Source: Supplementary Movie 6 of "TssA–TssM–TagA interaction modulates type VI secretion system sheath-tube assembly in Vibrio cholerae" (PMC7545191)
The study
The type VI secretion system (T6SS) is a needle-like weapon of bacteria. A sheath around an inner tube is built inside the cell, contracts to push the tube out, and is then taken apart for recycling. The authors delete or overexpress T6SS parts and film the sheath to ask what controls the start and end of its assembly. Two of these proteins, TssA and TagA, share a conserved N-terminal domain, ImpA_N.

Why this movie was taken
It compares two strains with contractile sheaths. Left (ΔImpA-tssA): TssA lacks its ImpA_N domain. Right (ΔΔImpA): both TssA and TagA lack it. The sheath protein VipA is fused to sfGFP, shown in grayscale. Living cells lie on an agarose pad, without prey; widefield fluorescence, one frame every 10 s for 5 min. The scale bar is probably 5 µm (its length is not given for the movie itself).

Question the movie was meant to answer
Do sheaths assemble in these strains, how often and in what form, and does removing the second ImpA_N domain make any difference?

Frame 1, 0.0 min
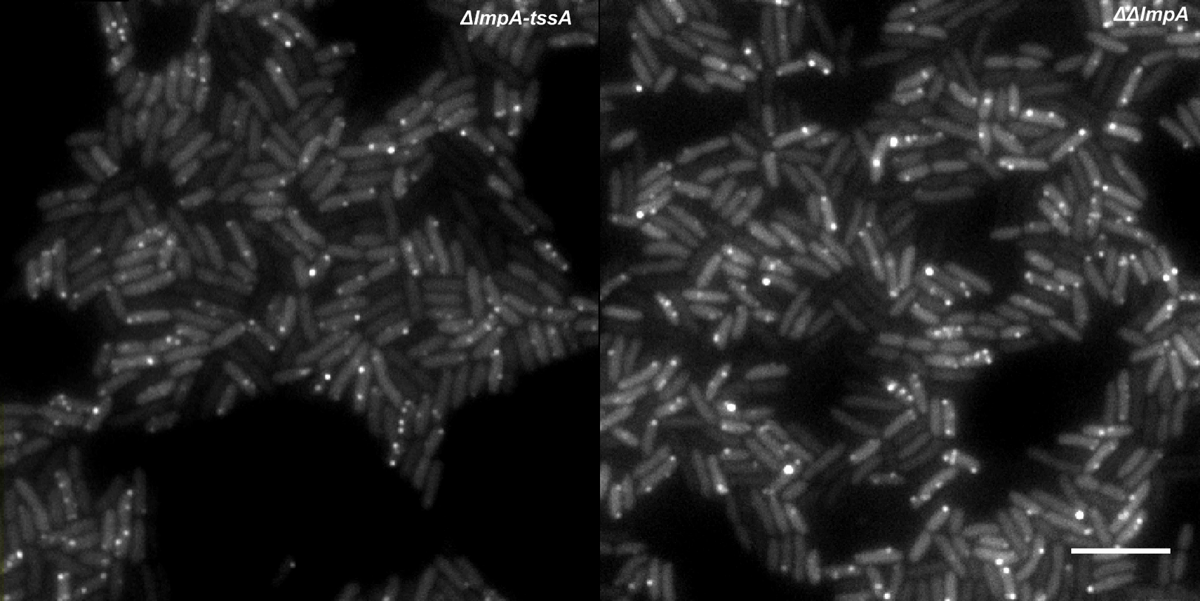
These Vibrio cholerae cells make T6SS sheaths from VipA and VipB, and VipA-sfGFP reports both the free subunit pool and anything assembled from it. From other work, a membrane complex and baseplate start the structure at the envelope. TssA helps initiation and stays at the growing distal end while sheath and inner tube extend across the cell; wild type extends at about 23 nm/s, but cells with no TssA manage only about 3 nm/s (PMC6745524). TagA acts at the far side to end extension and hold the sheath, contraction takes milliseconds, and ClpV then dismantles the sheath for reuse. The experiment asks whether TssA can still support this without its ImpA_N domain, and whether TagA's copy of that domain matters as well.

At this moment most VipA in both strains appears unassembled, giving the rods an even cytoplasmic glow. Many cells also hold one or more compact foci, often near a pole or the cell edge. Longer structures are scarce, but one ΔΔImpA cell already holds a bar of VipA across most of its width, which looks like an extended sheath. The foci could be short or newly started sheaths, contracted sheaths awaiting ClpV, or inert VipA aggregates; the very brightest are probably aggregates or debris from dead cells. ΔΔImpA cells look somewhat brighter with more intense foci, but one frame cannot show whether assembly differs. Growth, shortening or turnover over the next frames would separate these possibilities, and growth may be slow.

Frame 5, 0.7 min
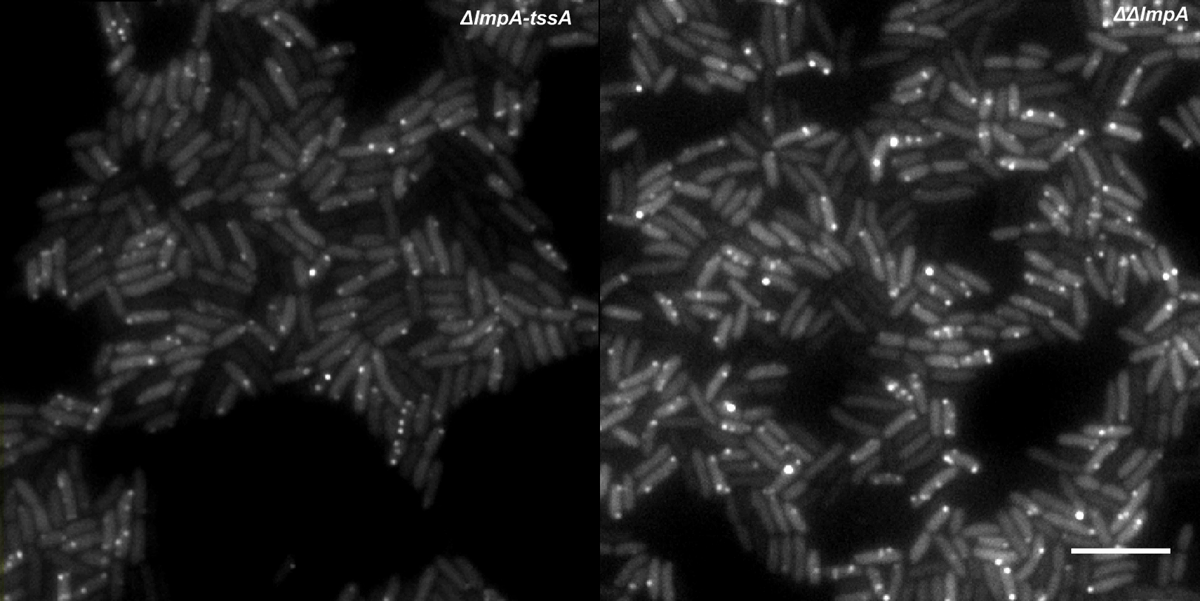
Some ΔΔImpA cells are already assembling sheaths, but slowly. In a cell bordering a gap between colonies, a new VipA focus appears at the cell edge at 0.2-0.3 min beside an older focus and begins to stretch inward. In a second cell, a focus elongates from a spot to a bar of about 0.35 µm. In a third, a bar across the cell's width stays unchanged, so an extended sheath can wait without firing. Wild-type sheaths cross the cell within tens of seconds, but sheaths without TssA extend several times more slowly (PMC6745524), so a focus that barely changes in 40 s need not be inert.

Most foci in both strains still keep their place and brightness; these could be aggregates, stalled structures or very slow sheaths. In ΔImpA-tssA, one bright focus near the colony's middle loses more than a third of its intensity relative to the cytoplasm, while a new faint focus forms in a cell on the upper left. ClpV could be dismantling a contracted sheath in the first, although movement out of focus would look similar. The weaker cytoplasmic glow across this strain is probably bleaching or scaling rather than VipA being consumed.

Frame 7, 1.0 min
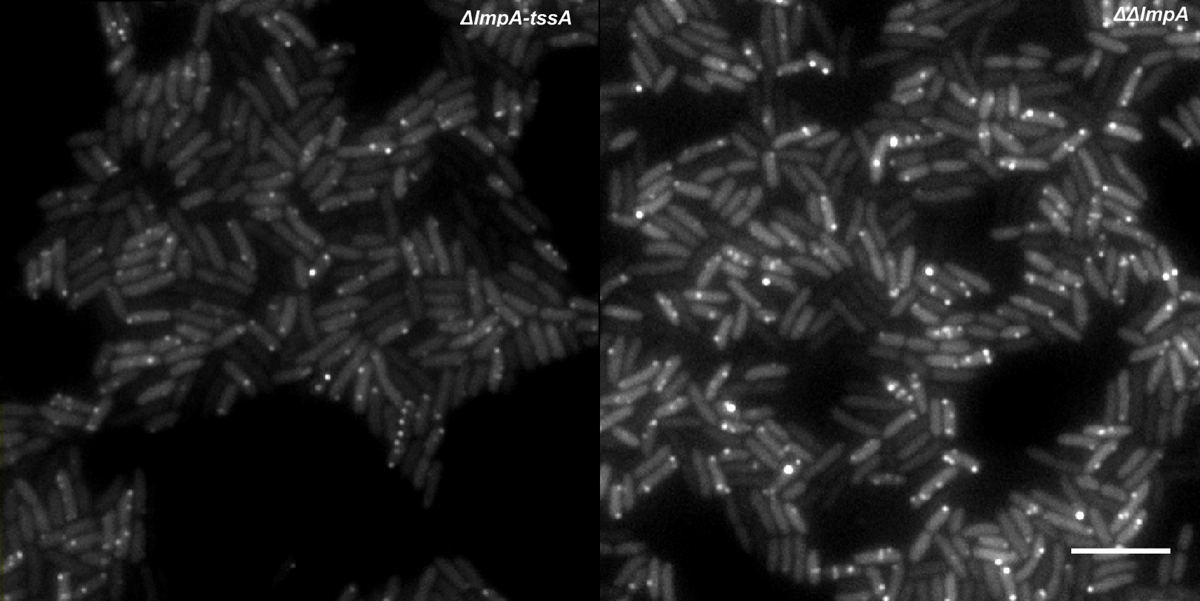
Several ΔΔImpA sheaths change in these 20 s. The sheath that began at a cell edge beside an older focus now lengthens from a spot to a bar of about 0.45 µm, and another cell extends a short bar across its middle, from about 0.30 to 0.38 µm. In a third cell, a bright oblong VipA structure at one pole becomes rounder and brighter by 1.0 min, as expected if a short sheath contracts between two samples. Contraction itself is too fast to see at 10 s intervals.

In ΔImpA-tssA, a new focus rises at the pole of an elongated cell near the middle, a possible initiation. The bright focus that was weakening near the middle keeps losing signal faster than the cells' general dimming, which favours ClpV disassembly over bleaching, though loss of focus is still possible.

Free VipA fills most cells, so subunit shortage is an unlikely limit. Most foci do not change, including the row in cells at the lower colony margin of ΔImpA-tssA. TssA without ImpA_N therefore seems able to support some assembly, and loss of TagA's ImpA_N domain as well does not abolish it.

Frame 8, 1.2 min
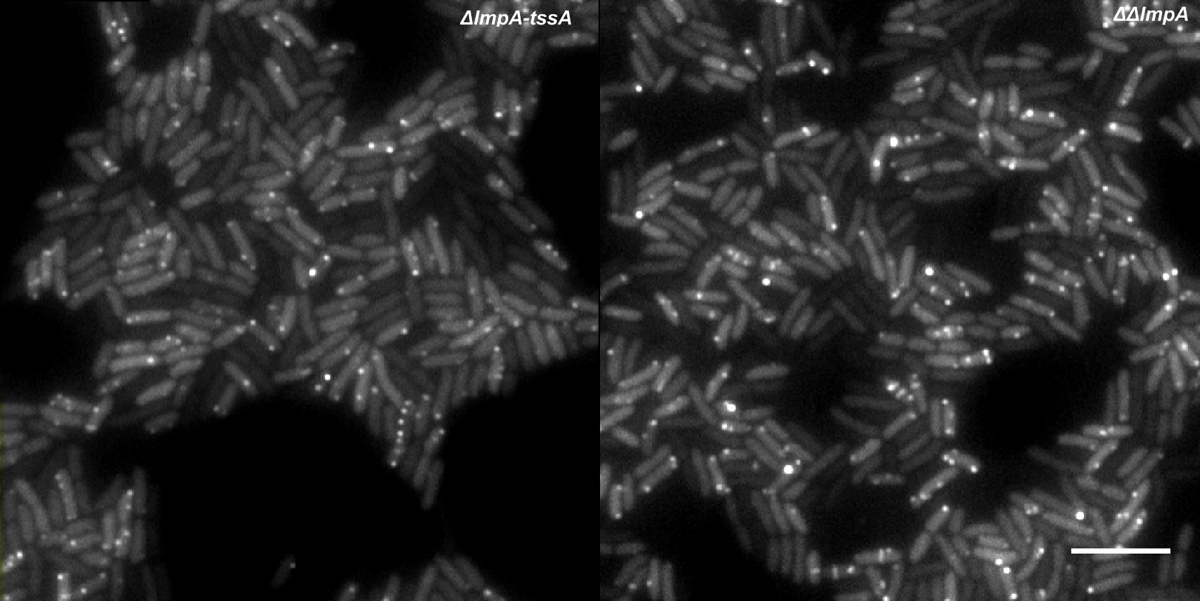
One ΔΔImpA cell appears to have just fired. The oblong VipA structure at its pole is now a compact spot displaced into the cell, as a contracted sheath remnant would be. In the same strain, the bar that began at a cell edge keeps extending toward the opposite side, and a faint focus at another cell's edge brightens, probably an early sheath. ΔImpA-tssA also gains signal in the new polar focus of the elongated cell near the middle, while the focus that had been fading nearby is almost gone.

Cytoplasm and foci brighten together by roughly a half across ΔImpA-tssA in this one step, including in cells without foci, whereas ΔΔImpA stays level. New VipA-sfGFP could not be made and matured this fast and this uniformly, so this is a change of scaling or illumination rather than of protein. It neither proves nor excludes bleaching as the cause of the steady dimming before it.

The free VipA pool therefore seems essentially constant, with assembly confined to a minority of cells.

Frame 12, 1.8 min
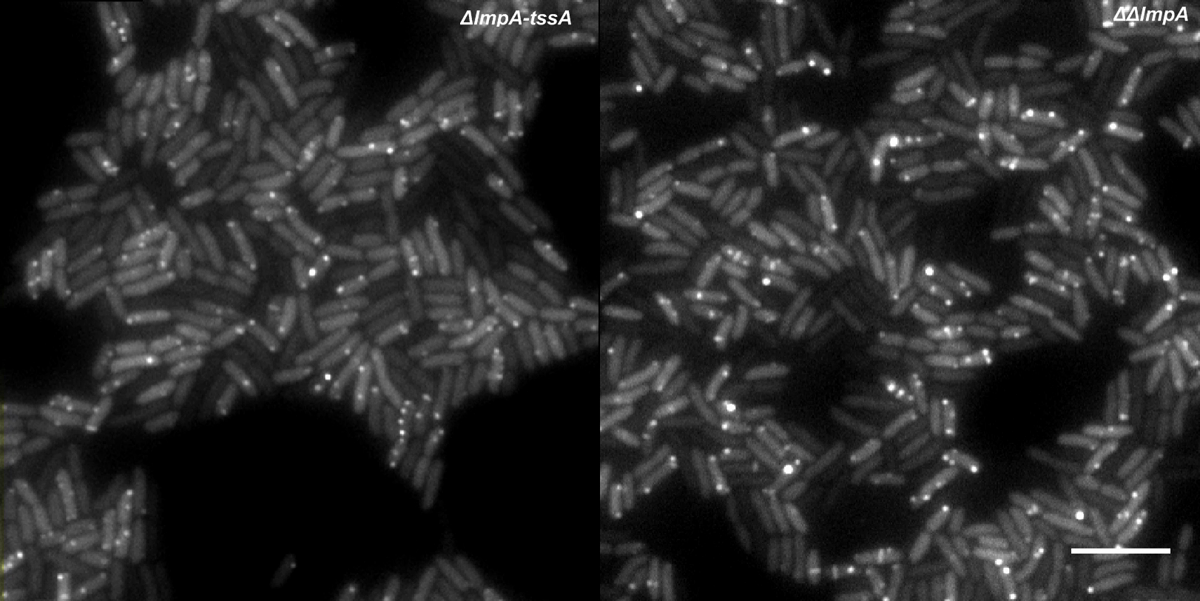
Both strains are extending short sheaths. In ΔΔImpA, the bar that began at a cell edge reaches about 0.55 µm, most of the way across its cell, roughly a minute after it started, and stays extended. A focus at another cell's edge is lengthening into a bar, and a third bar lies across its cell's middle. The sheath that had contracted at a pole fades to nothing by 1.7 min, about 40 s after it compacted, consistent with ClpV disassembly.

In ΔImpA-tssA, a cell below the colony's middle turns its edge focus into a bar across the cell, about 0.45 µm long by 1.8 min. A cell in the upper left gains a new focus from about 1.5 min, probably a new sheath. The cross-shaped signal in a cell near the top of the colony resolves into separate foci that move within the cell, so overlapping foci explain it better than a contracting sheath.

Several tens of seconds to minutes per sheath is slow for V. cholerae and resembles the slow extension of cells lacking TssA (PMC6745524). TssA without ImpA_N therefore probably supports extension only poorly. Many other foci persist unchanged in both strains.

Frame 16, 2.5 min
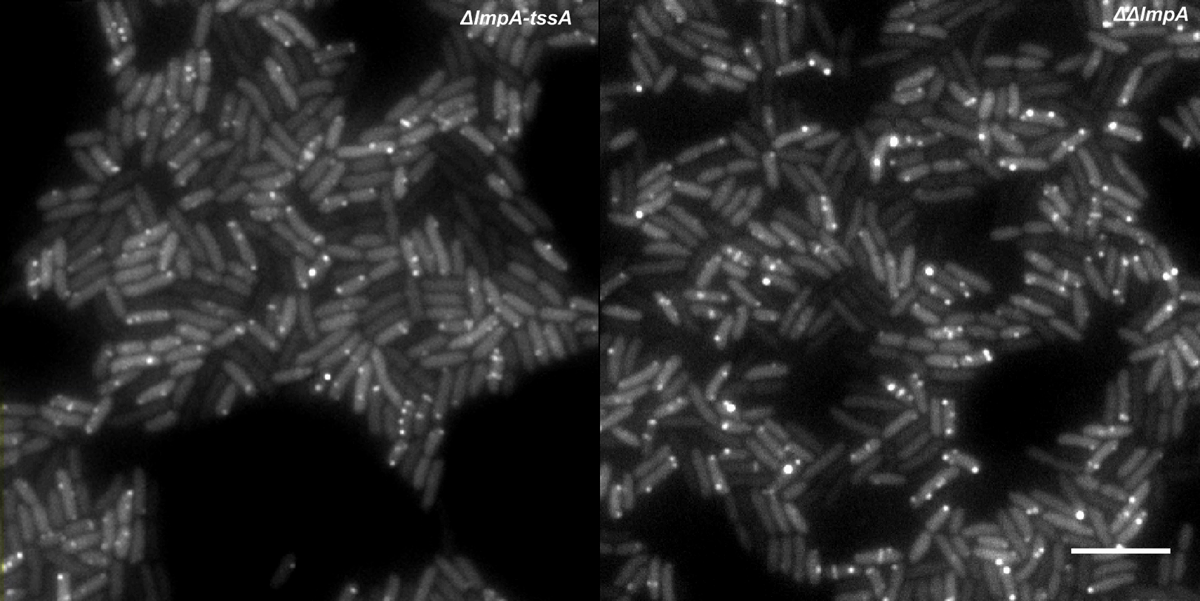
Two ΔΔImpA sheaths fire in this interval. A bar across one cell's middle becomes a shorter, brighter spot between 1.8 and 2.0 min, and one in another cell does the same by 2.5 min. Shortening with a gain in brightness is what contraction between samples should give, because the same VipA is packed into less length; tilt or defocus would not brighten it. Two other bars in this strain remain extended, one spanning its cell for over two minutes by now, so sheaths can wait a long time before contraction even without TagA's ImpA_N domain.

ΔImpA-tssA cells also hold extended sheaths. The bar below the middle grows slightly, to about 0.5 µm, and a cell at the colony's outer flank keeps a thin bar across its width throughout. Another cell below the middle has a polar focus that brightened at about 1.7 min and stays bright, possibly a contracted sheath.

The separate foci in the former cross-shaped cell persist, which fits aggregates or several stable assemblies. Both strains therefore assemble short sheaths, in a minority of cells, while free VipA remains abundant.

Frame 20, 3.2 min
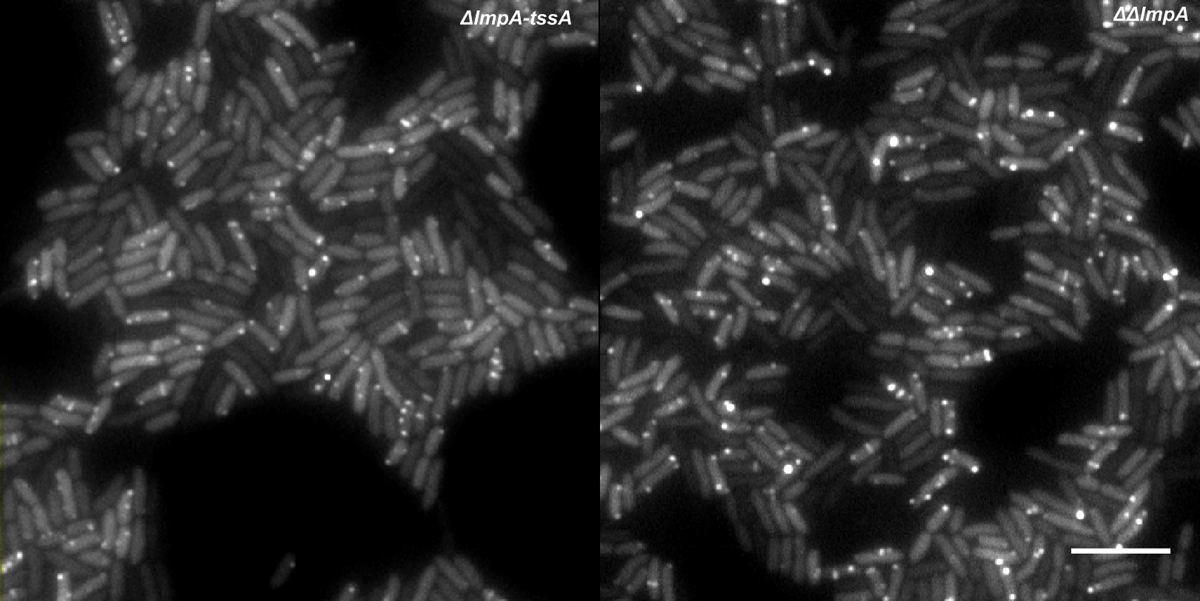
Sheaths contract in both strains. In ΔImpA-tssA, the thin bar in a cell at the colony's outer flank collapses to a compact spot nearly half again as bright between 2.5 and 2.7 min. The polar focus of the elongated cell near the middle, which had slowly elongated, becomes compact and brighter at 2.8 min. In ΔΔImpA, the long-lived bar beside a colony gap contracts between 2.5 and 2.7 min, and the bar present from the very start contracts by 3.2 min, after about three minutes extended. Another ΔΔImpA sheath spans its cell about two minutes after it started as an edge focus, and one more is extending.

Disassembly continues too. In a ΔImpA-tssA cell below the middle, a bright polar focus disappears by 3.2 min while the focus at the cell's other pole stays, so ClpV action is more likely than a focus shift. A bright focus near the lower left loses about 40% of its signal from 2.8 to 3.0 min, with the cause unclear.

In the stack of cells near the middle, new foci have formed at staggered times, beside an older bright focus that stays steady, so initiation fits better than a local focus shift. Below the middle, the bar across one cell remains extended. Removing TagA's ImpA_N domain as well causes no visible loss of assembly.

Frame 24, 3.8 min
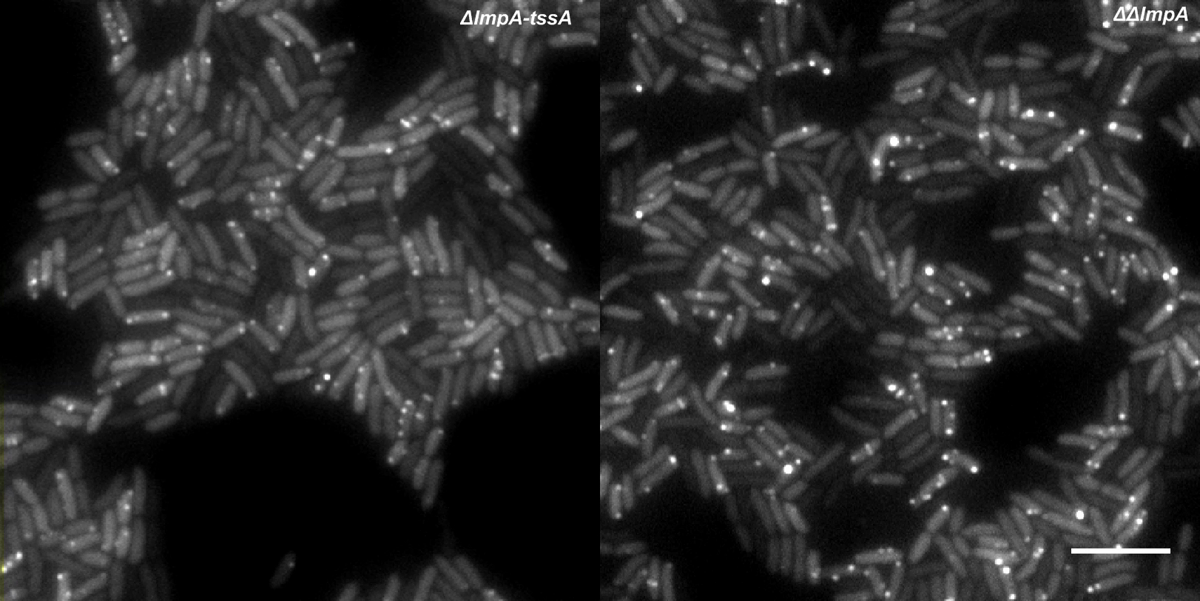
ClpV is probably clearing a contracted sheath in an elongated ΔImpA-tssA cell near the colony's middle. Its polar VipA focus formed at about 0.8-1.0 min, elongated slightly, became compact and brighter at 2.8 min, and now fades almost completely from 3.3 to 3.8 min. The two bright foci just beside it hold steady, so a local focus shift is unlikely. The whole cycle of initiation, slow growth, contraction and disassembly has thus played out in three minutes.

Below the middle, the bar across one cell's end lasts at about 0.55-0.6 µm until 3.7 min, then becomes shorter and brighter by 3.8 min. This favours contraction over tilt. In the stack near the middle, new foci persist and one begins to stretch across its cell.

ΔΔImpA shows the same cycle. A sheath that took about two minutes to span its cell contracts by 3.3 min, and the remnant of an earlier contraction dims through the interval. TssA without ImpA_N therefore still supports short sheaths that contract and are recycled, and loss of TagA's ImpA_N domain leaves this possible.

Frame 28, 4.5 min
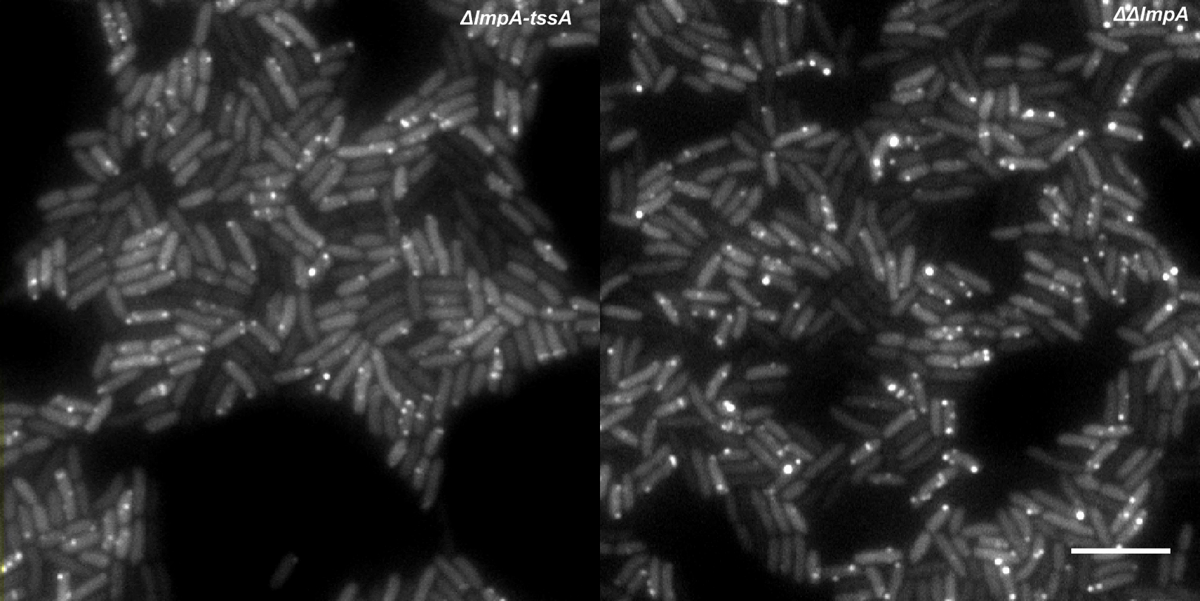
Three sheaths contract by 4.3 min, one in ΔImpA-tssA and two in ΔΔImpA. In the upper left of the ΔImpA-tssA colony, a thin bar that grew from a focus first seen near 1.5 min, to about 0.45 µm, becomes a spot about half again as bright between 4.2 and 4.3 min. In two ΔΔImpA cells, bars across the cell's width shorten and brighten in the same 10 s step; one grew from a focus over roughly two minutes, the other over about three. The gain in brightness argues against tilt or defocus.

In another ΔΔImpA cell, the sheath that contracted at 3.3 min is dismantled: its compact remnant fades and is gone by 4.5 min, about a minute after contraction. With its focus first seen at about 1.0 min, this is a complete T6SS cycle in a strain where both ImpA_N domains are missing. The elongated ΔImpA-tssA cell that lost its polar focus stays mostly clear, which supports disassembly there too.

In the stack near the middle of ΔImpA-tssA, two cells now hold short bars across their width that are still growing, so these are sheaths and not a focus effect. Most other foci in both strains stay put.

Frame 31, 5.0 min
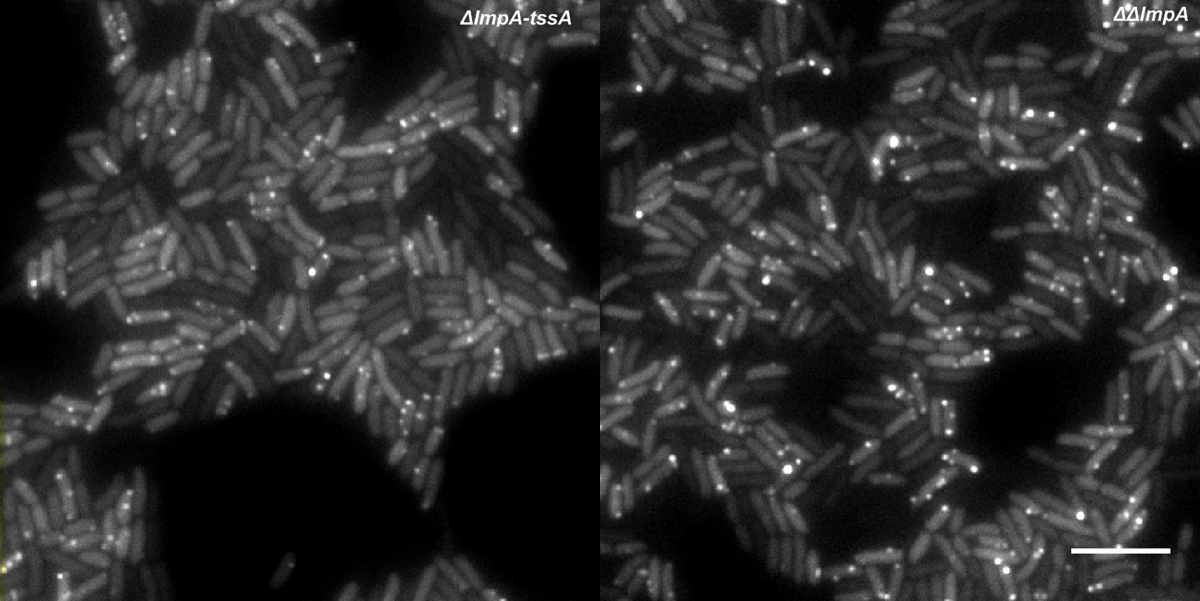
A ΔImpA-tssA cell in the upper left of the colony contracts a sheath between 4.7 and 4.8 min. Its VipA bar had been extending slowly since about 2.7 min, to nearly 0.5 µm, and then becomes compact and about a third brighter while nearby foci change little. It is a neighbour of the cell whose bar contracted at 4.3 min, and that cell's remnant is still present. The elongated cell that cleared its polar focus gains a new one at the same pole, possibly a second round of assembly. In the stack near the middle, two thin bars reach across much of their cells and have not fired by 5.0 min.

In ΔΔImpA, the two sheaths that contracted at 4.3 min remain as bright spots. Most other foci hold in both strains.

Over the five minutes, cells of both strains assemble short sheaths across the cell's width, slowly and in a minority of cells, and these can contract and be dismantled. I see no clear difference when TagA's ImpA_N domain is removed as well, although a modest one is not excluded. Abundant free VipA and extension over one to three minutes point to inefficient initiation and slow polymerization rather than subunit shortage.

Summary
V. cholerae builds its T6SS sheath from VipA and VipB on an envelope baseplate. In wild type, TssA supports initiation and extension, TagA acts at the far end of the finished sheath, and ClpV recycles it after contraction.

Here both mutants kept most VipA free in the cytoplasm from 0.0 to 5.0 min, alongside compact foci, many of which never changed. A minority of cells in both strains built short sheaths, usually across the cell's width. Edge foci lengthened over one to three minutes into bars of about 0.45-0.6 µm (taking the scale bar as 5 µm), then became compact and brighter within one 10 s step, as expected of contraction. In ΔImpA-tssA this happened at 2.7, 2.8, 3.8, 4.3 and 4.8 min in five different cells, and one of them lost the remnant from 3.3 to 3.8 min. In ΔΔImpA at least eight cells did so, and one showed the whole cycle: focus at 1.0 min, bar across the cell by 2.8 min, contraction by 3.3 min, cleared by 4.5 min. Contraction itself is too fast to see.

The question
Sheaths do assemble and contract in both strains, at low frequency: five clear cases in ΔImpA-tssA and eight in ΔΔImpA, among roughly 200-300 cells each. These are minimum counts. The form is a short bar that extends at roughly 3-9 nm/s, against about 23 nm/s in wild type and 3 nm/s without TssA (PMC6745524).

Removing TagA's ImpA_N domain as well makes no clear difference. Of the bright foci, about a quarter appeared or vanished in ΔImpA-tssA and about a sixth in ΔΔImpA, but fading foci at colony edges may inflate the first figure. The paper's companion movies put this in context: about 35-45% turned over in parental cells and almost none in ΔtssA. TssA without ImpA_N is therefore probably impaired but not null. This movie alone has no wild type.

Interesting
Most foci persist for five minutes in both strains. In the companion ΔtssA movie nearly all do, so they do not need TssA. They may be dead-end aggregates, or stalled structures that ClpV cannot clear. Persistence is certain, its cause is not. Photobleaching recovery and co-imaging of baseplate TssK, VipA and ClpV would distinguish them.

Sheaths can wait extended for a long time before firing, about three minutes in one ΔΔImpA cell. TagA's remaining part may still hold them, or another factor may trigger contraction. The waiting is clear, the cause a guess. Comparing dwell times with full tagA deletion would test it.

Stacked ΔImpA-tssA cells near the colony's middle start new foci at staggered times, and two of these grow into thin bars by 5.0 min while an older focus nearby stays steady. Assembly may be correlated between touching cells, or this may be chance. A spatial statistic over many fields would tell.

Free VipA differs strongly between neighbours, including a patch of dim cells at the right of the ΔImpA-tssA colony. Siblings could share low T6SS expression, or dim cells could lie out of focus or be leaky. The difference is clear, its cause uncertain. A constitutive second fluorophore, a viability dye and lineage tracking would separate these.

